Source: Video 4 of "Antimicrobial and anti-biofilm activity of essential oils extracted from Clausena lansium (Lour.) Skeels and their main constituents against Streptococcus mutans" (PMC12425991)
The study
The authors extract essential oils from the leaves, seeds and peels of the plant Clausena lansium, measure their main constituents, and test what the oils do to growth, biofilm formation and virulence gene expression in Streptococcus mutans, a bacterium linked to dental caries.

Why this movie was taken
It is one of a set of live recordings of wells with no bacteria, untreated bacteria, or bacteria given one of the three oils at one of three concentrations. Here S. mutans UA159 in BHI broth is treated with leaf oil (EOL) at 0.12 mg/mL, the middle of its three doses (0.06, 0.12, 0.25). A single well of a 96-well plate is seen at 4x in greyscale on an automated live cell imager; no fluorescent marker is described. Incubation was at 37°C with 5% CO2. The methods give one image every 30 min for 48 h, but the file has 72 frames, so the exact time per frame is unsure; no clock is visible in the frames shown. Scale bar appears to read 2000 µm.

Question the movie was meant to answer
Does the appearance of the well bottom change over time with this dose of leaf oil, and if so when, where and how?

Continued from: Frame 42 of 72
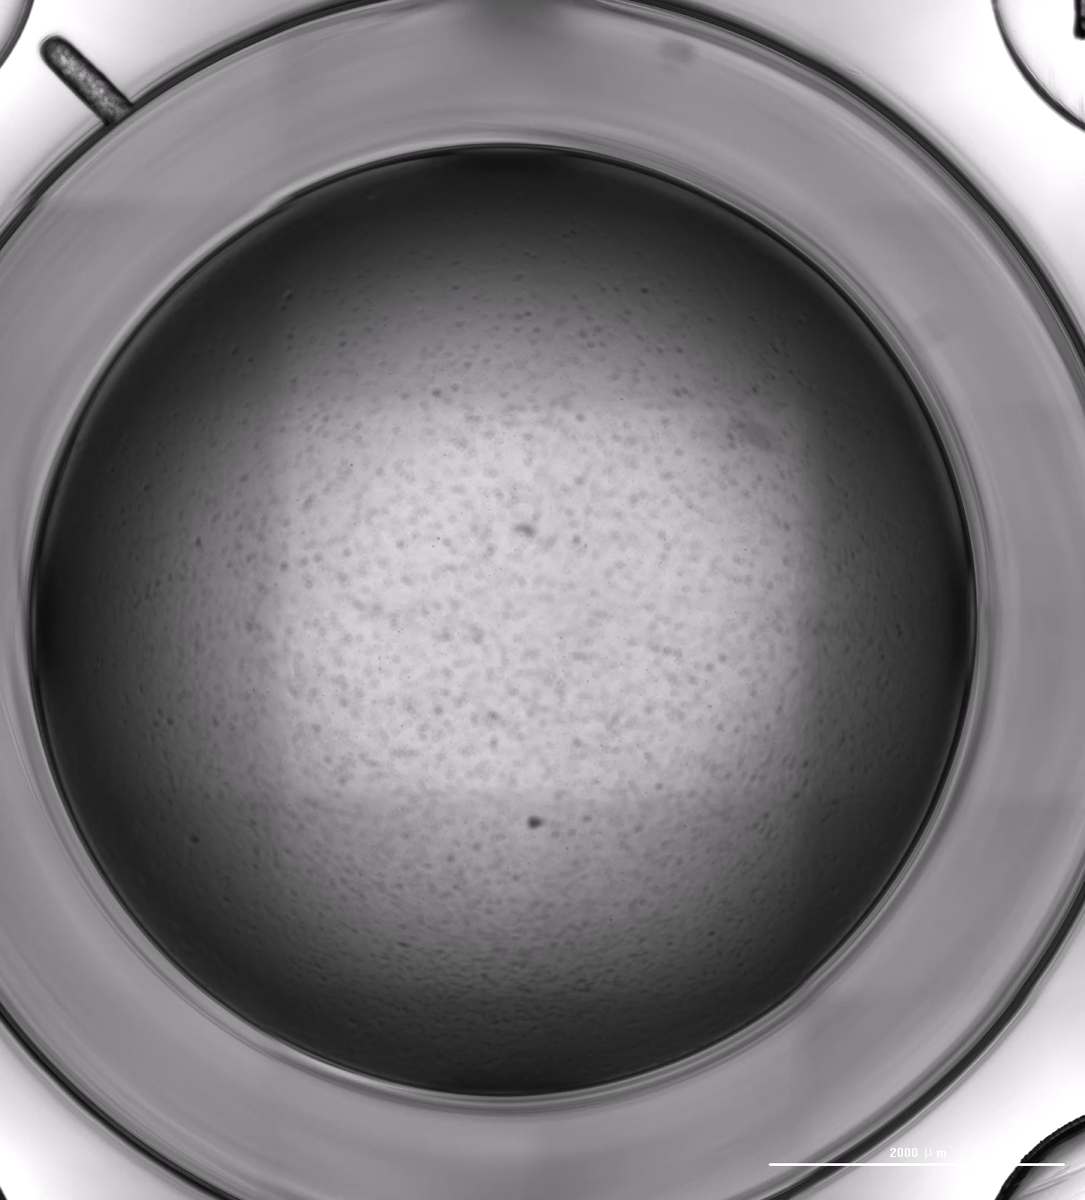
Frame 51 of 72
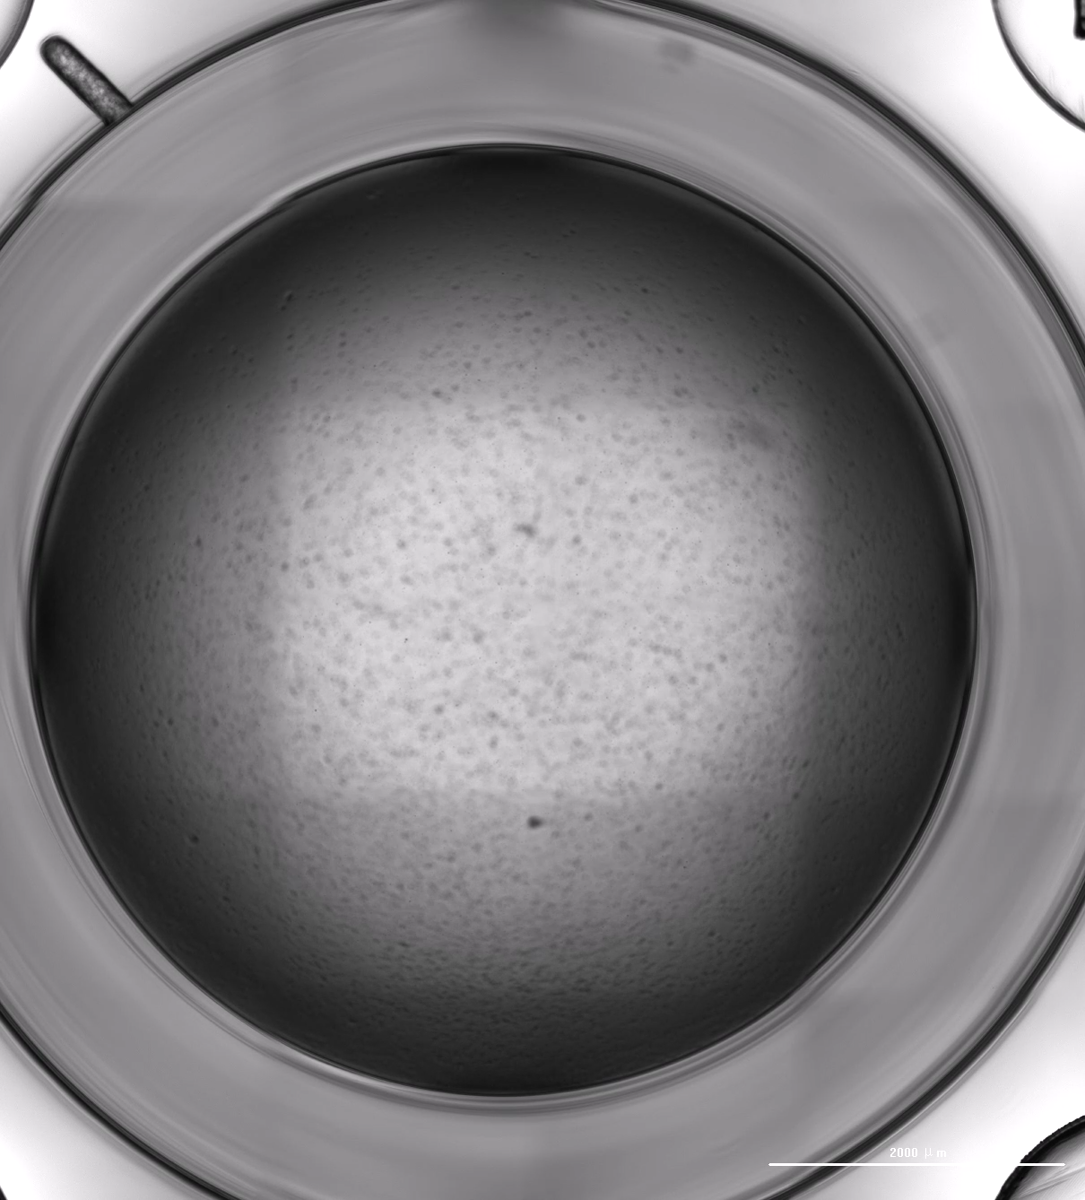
The population still shows no visible growth, film or late regrowth at roughly 25-33.5 h. The central floor remains about as clear as before, with no film, spreading microcolony or settled carpet. If enough cells had survived and the oil had lost its activity through evaporation, renewed division might by now have clouded the broth or enlarged clumps. In the series' well with half this dose, dark lobed bodies are already large by this age, so doubling the dose has at least delayed such outgrowth by many hours. The floor alone still cannot separate killing from arrest.

The soft specks keep their places, number and darkness without enlarging or joining, as inert or arrested clumps would. Two darker stationary spots near the outer floor, one of them the plainest after the large dark body, are equally unchanged, so they show attachment or settling but no division. The few sharp specks are still replaced between frames, so they remain unanchored, and the dark body stays unchanged throughout.

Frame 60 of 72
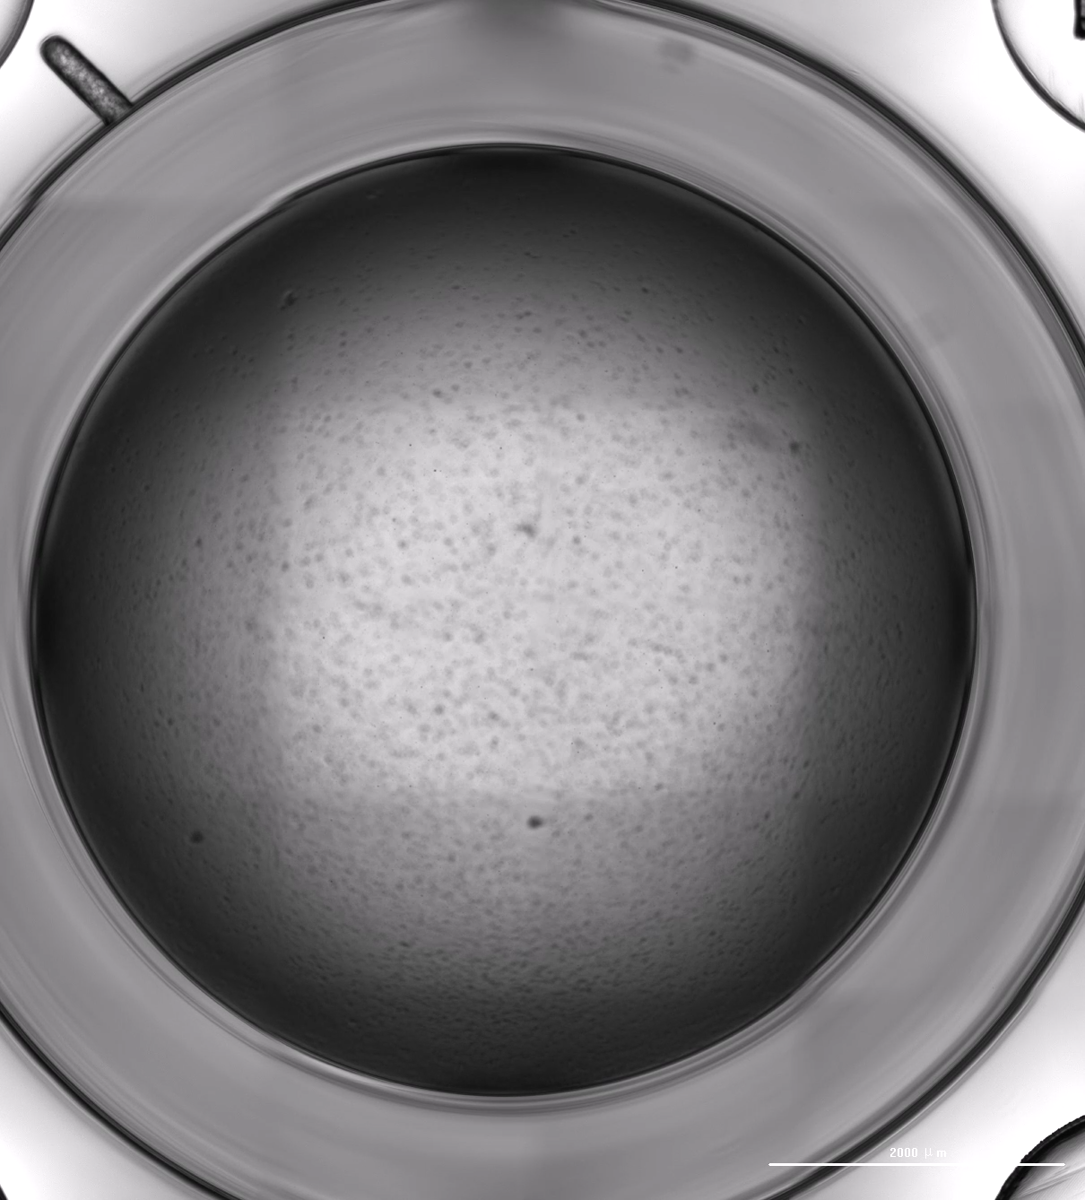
A few survivors are probably growing out as isolated microcolonies, while most of the population remains suppressed. From about 26-35 h, early in this interval, three bodies in the outer part of the floor begin to darken and widen in place, and by roughly 29.5-39.5 h they span about 75-105 µm. One grows at a stationary spot already there for many hours, a second beside another such spot, and a third next to the faint smudge where nothing distinct stood before. Their widths increase by about a tenth to a fifth per frame, plausible for cocci dividing and staying joined through adhesins or matrix. The half-dose well of the series produces similar bodies far earlier and in much greater number, which links the outgrowth to escape from the oil. Tolerant cells, or oil lost by evaporation, could permit this.

Elsewhere the centre stays clear and the soft specks neither enlarge nor darken, so regrowth is local rather than a confluent film.

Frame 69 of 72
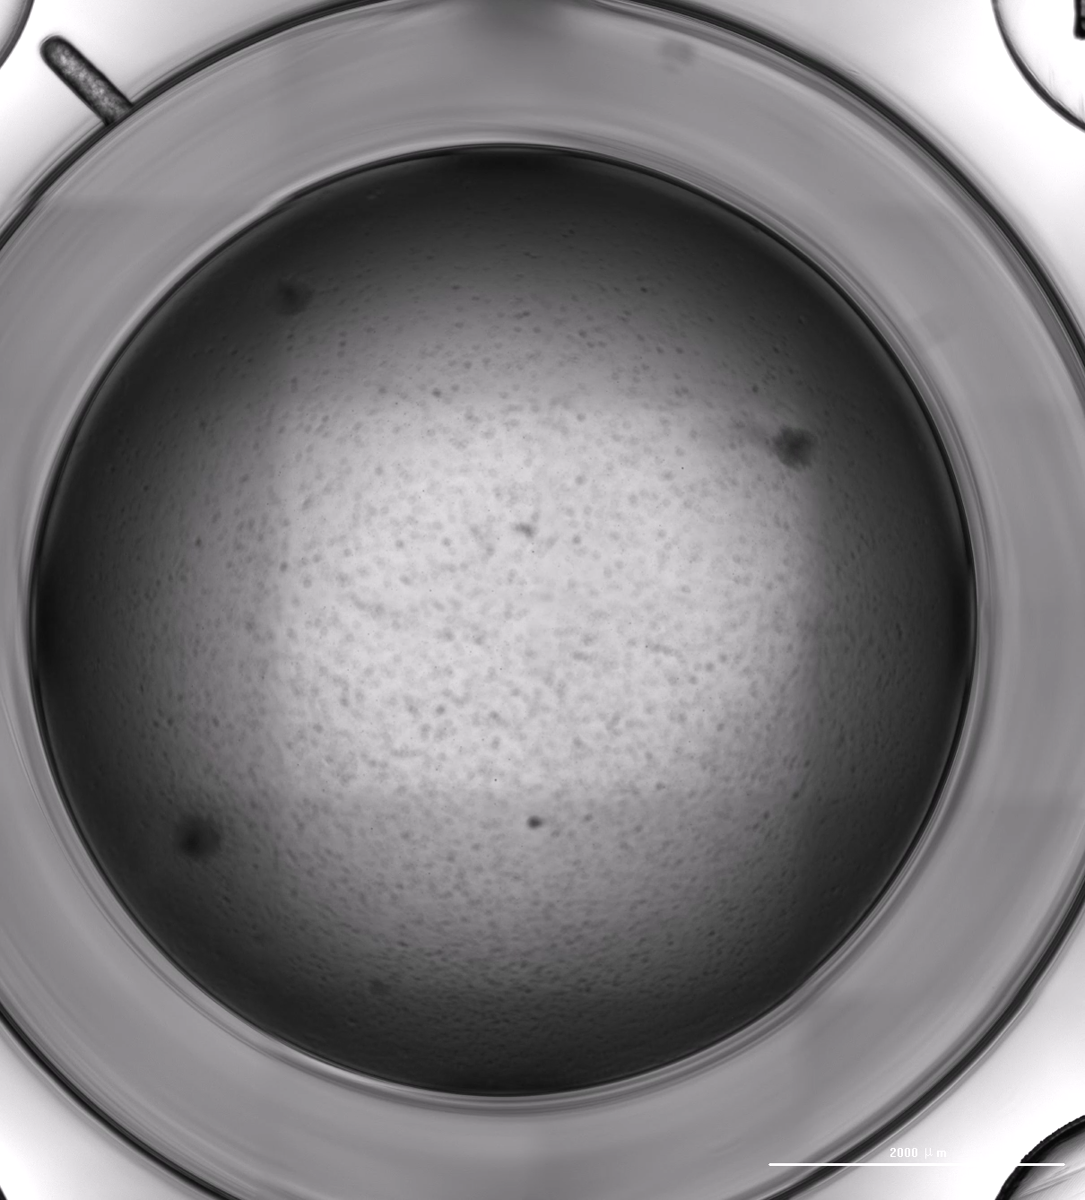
Scattered founders are now clearly growing out on the floor, while most of the population remains suppressed at roughly 34-45.5 h. Three bodies, well apart in the outer floor, darken and widen in place to roughly 220-450 µm, three to five times their width 4.5-6 h earlier, and a fourth has reached about 100 µm nearer the rim. The large dark body and the soft specks do not enlarge, so focus cannot explain this.

If the bodies are *S. mutans*, this widening implies three to five doublings if they are flat and five to seven if compact. That is near the pace of the untreated well, whose turbidity early on doubles about every 1.2-1.3 frames, and fits tolerant survivors, or oil that has evaporated. Daughter cells are probably held together by adhesins and matrix, since the broth between the bodies stays clear; ordinary UA159 grows in broth as an even suspension, while an envelope-defective mutant clumps into masses in clear broth [PMC6141683].

The dark cores with fuzzy, uneven edges make merging droplets unlikely. A contaminant could spread similarly, but the half-dose well forms the same kind of bodies earlier and the well without bacteria forms none. Identity would still need culture or higher magnification.

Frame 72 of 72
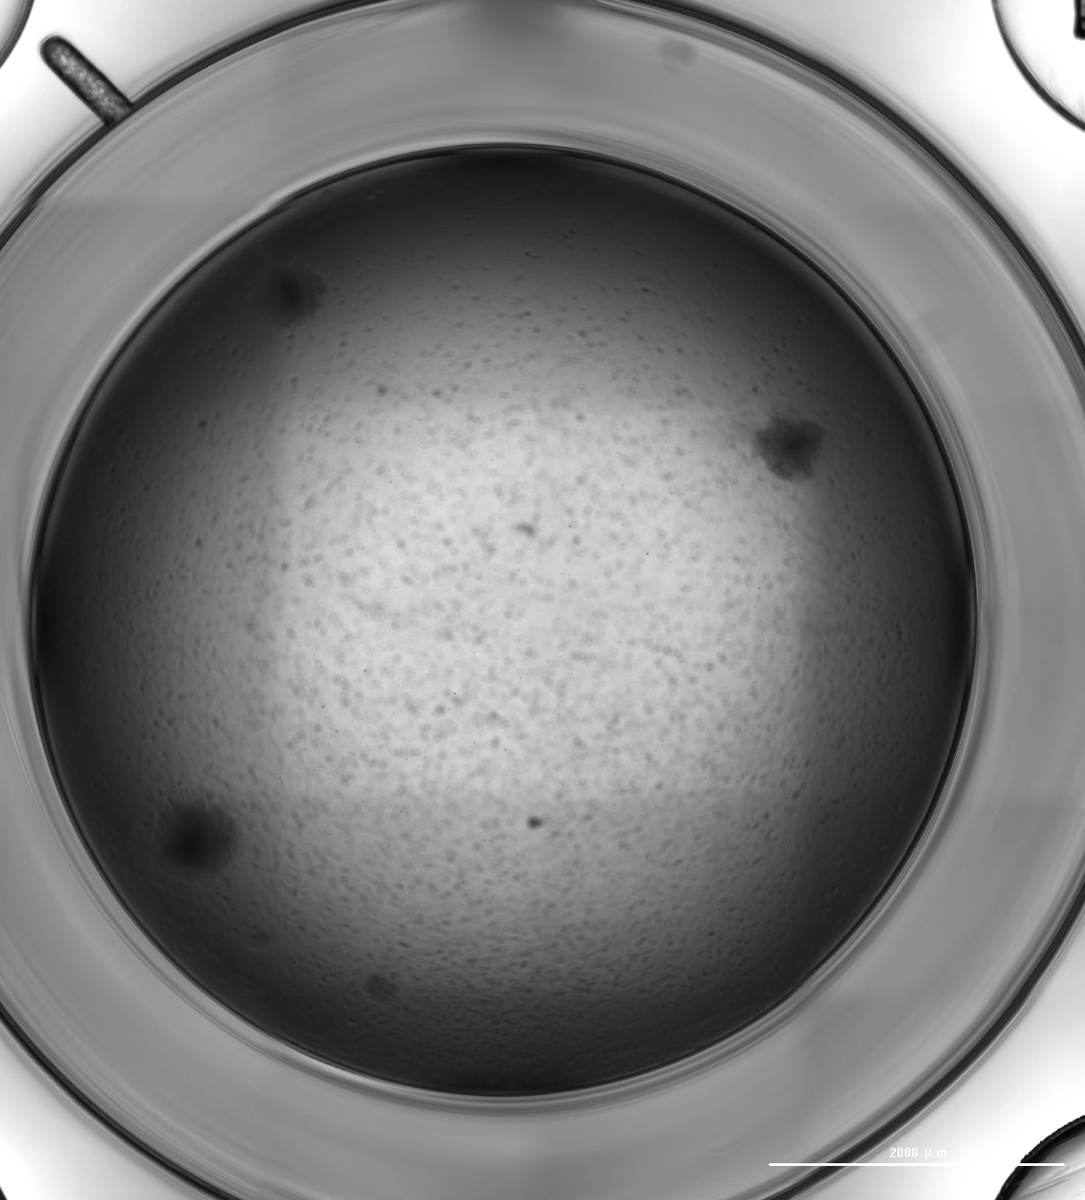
Isolated bodies keep expanding to the end of the recording, at roughly 35.5-48 h, while most of the population stays suppressed. Over only 1.5-2 h the two largest widen in place from about 300-450 to 500-600 µm, in every frame. The third reaches about 400 µm, the one near the rim about 150-200 µm, and a faint fifth appears beside it.

Their edges advance about 35-60 µm/h. Without motility, cocci spread only as daughter cells push outward or loose cells join. Most bodies still widen by a steady 10-20% per frame, so cells throughout each body seem to be multiplying, not only those at its edge; the largest one slows to about 10%, perhaps as nutrients run short and acid builds up inside. In the series' half-dose well, similar lobed bodies grow in the same proportional way, which favours clumped *S. mutans* released from the oil. A contaminant of the inoculum cannot be excluded, because a body that fills out evenly would be multiplying faster than the roughly 1.8 h doubling reported for UA159 in broth [PMC8264796], and single cells or hyphae are not resolved.

The soft specks do not enlarge and the centre stays clear. This dose thus shows no confluent film, only late, local outgrowth whose identity needs plating.

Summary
*S. mutans* cocci normally divide in chains, acidify the broth, settle, and attach through adhesins and matrix. The untreated well of this series goes almost black with cells within about 10-15 frames. With leaf oil at 0.12 mg/mL, labelled the MIC by the authors, this population never clouded the broth or built a visible film. From 0 to about 4 h (frames 1-6), the floor was clear and its sharp specks were loose. Soft, blurred stationary specks then multiplied, mostly over frames 6-15, and darkened until about frames 33-45 without widening or merging. Wells without bacteria, or with twice the oil, lack them, so they are probably clumps of cells and oil rather than condensation or precipitate. The clear centre fits suppressed growth, perhaps through membrane damage, although single cells cannot be resolved at 4x. Outgrowth began late and locally: three spots started to widen at about frames 52-54 (26-36 h). By 35.5-48 h (frame 72), the largest spanned roughly 500-600 µm, with lobed edges. They are probably surviving *S. mutans* growing as clumps; a contaminant is not excluded.

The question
Yes, the well bottom changes, in two ways. Soft specks spread over most of the readable floor, mainly between frames 6 and 15, darken more slowly until about frame 40, and then hold steady. From about frame 52, and clearly by frames 60-72, at least four isolated bodies expand in place in the outer part of the well. No confluent film or central clouding develops. The dose series gives this meaning: 0.25 mg/mL shows neither change, while 0.06 mg/mL shows soft specks and then dozens of similar bodies, starting about 20 frames earlier and growing much larger. The dose therefore holds back visible growth for at least a day, but not permanently. Whether most cells were killed or arrested is not shown, and frame timing is uncertain.

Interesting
1. One late body grows where a stationary spot stood from about frames 9-11, and another grows beside a second such spot. Their founders may have stayed arrested for a day or more before growing out. The positions are fairly secure; dormancy is a guess. Tracking at higher magnification, then replating in fresh oil, would separate tolerance from loss of oil activity.

2. The bodies widen by a steady proportion per frame, mostly 10-20%, at a pace near the untreated well's early rise in turbidity if they are compact. The same bodies in the half-dose well favour clumped *S. mutans*, with moderate confidence. Wild-type UA159 usually grows as an even suspension, so the oil may have changed how cells separate or stick. Gram staining, plating, 16S/ITS sequencing and z-stacks could test it.

3. Loose sharp specks became several times scarcer while soft stationary specks increased and darkened (frames 10 to 51). Loose clumps may have gathered into the stationary ones, perhaps at another depth. The trend is sure, its cause is not. A lipid dye, a live/dead stain, z-stacks and wells with oil but no bacteria would help.

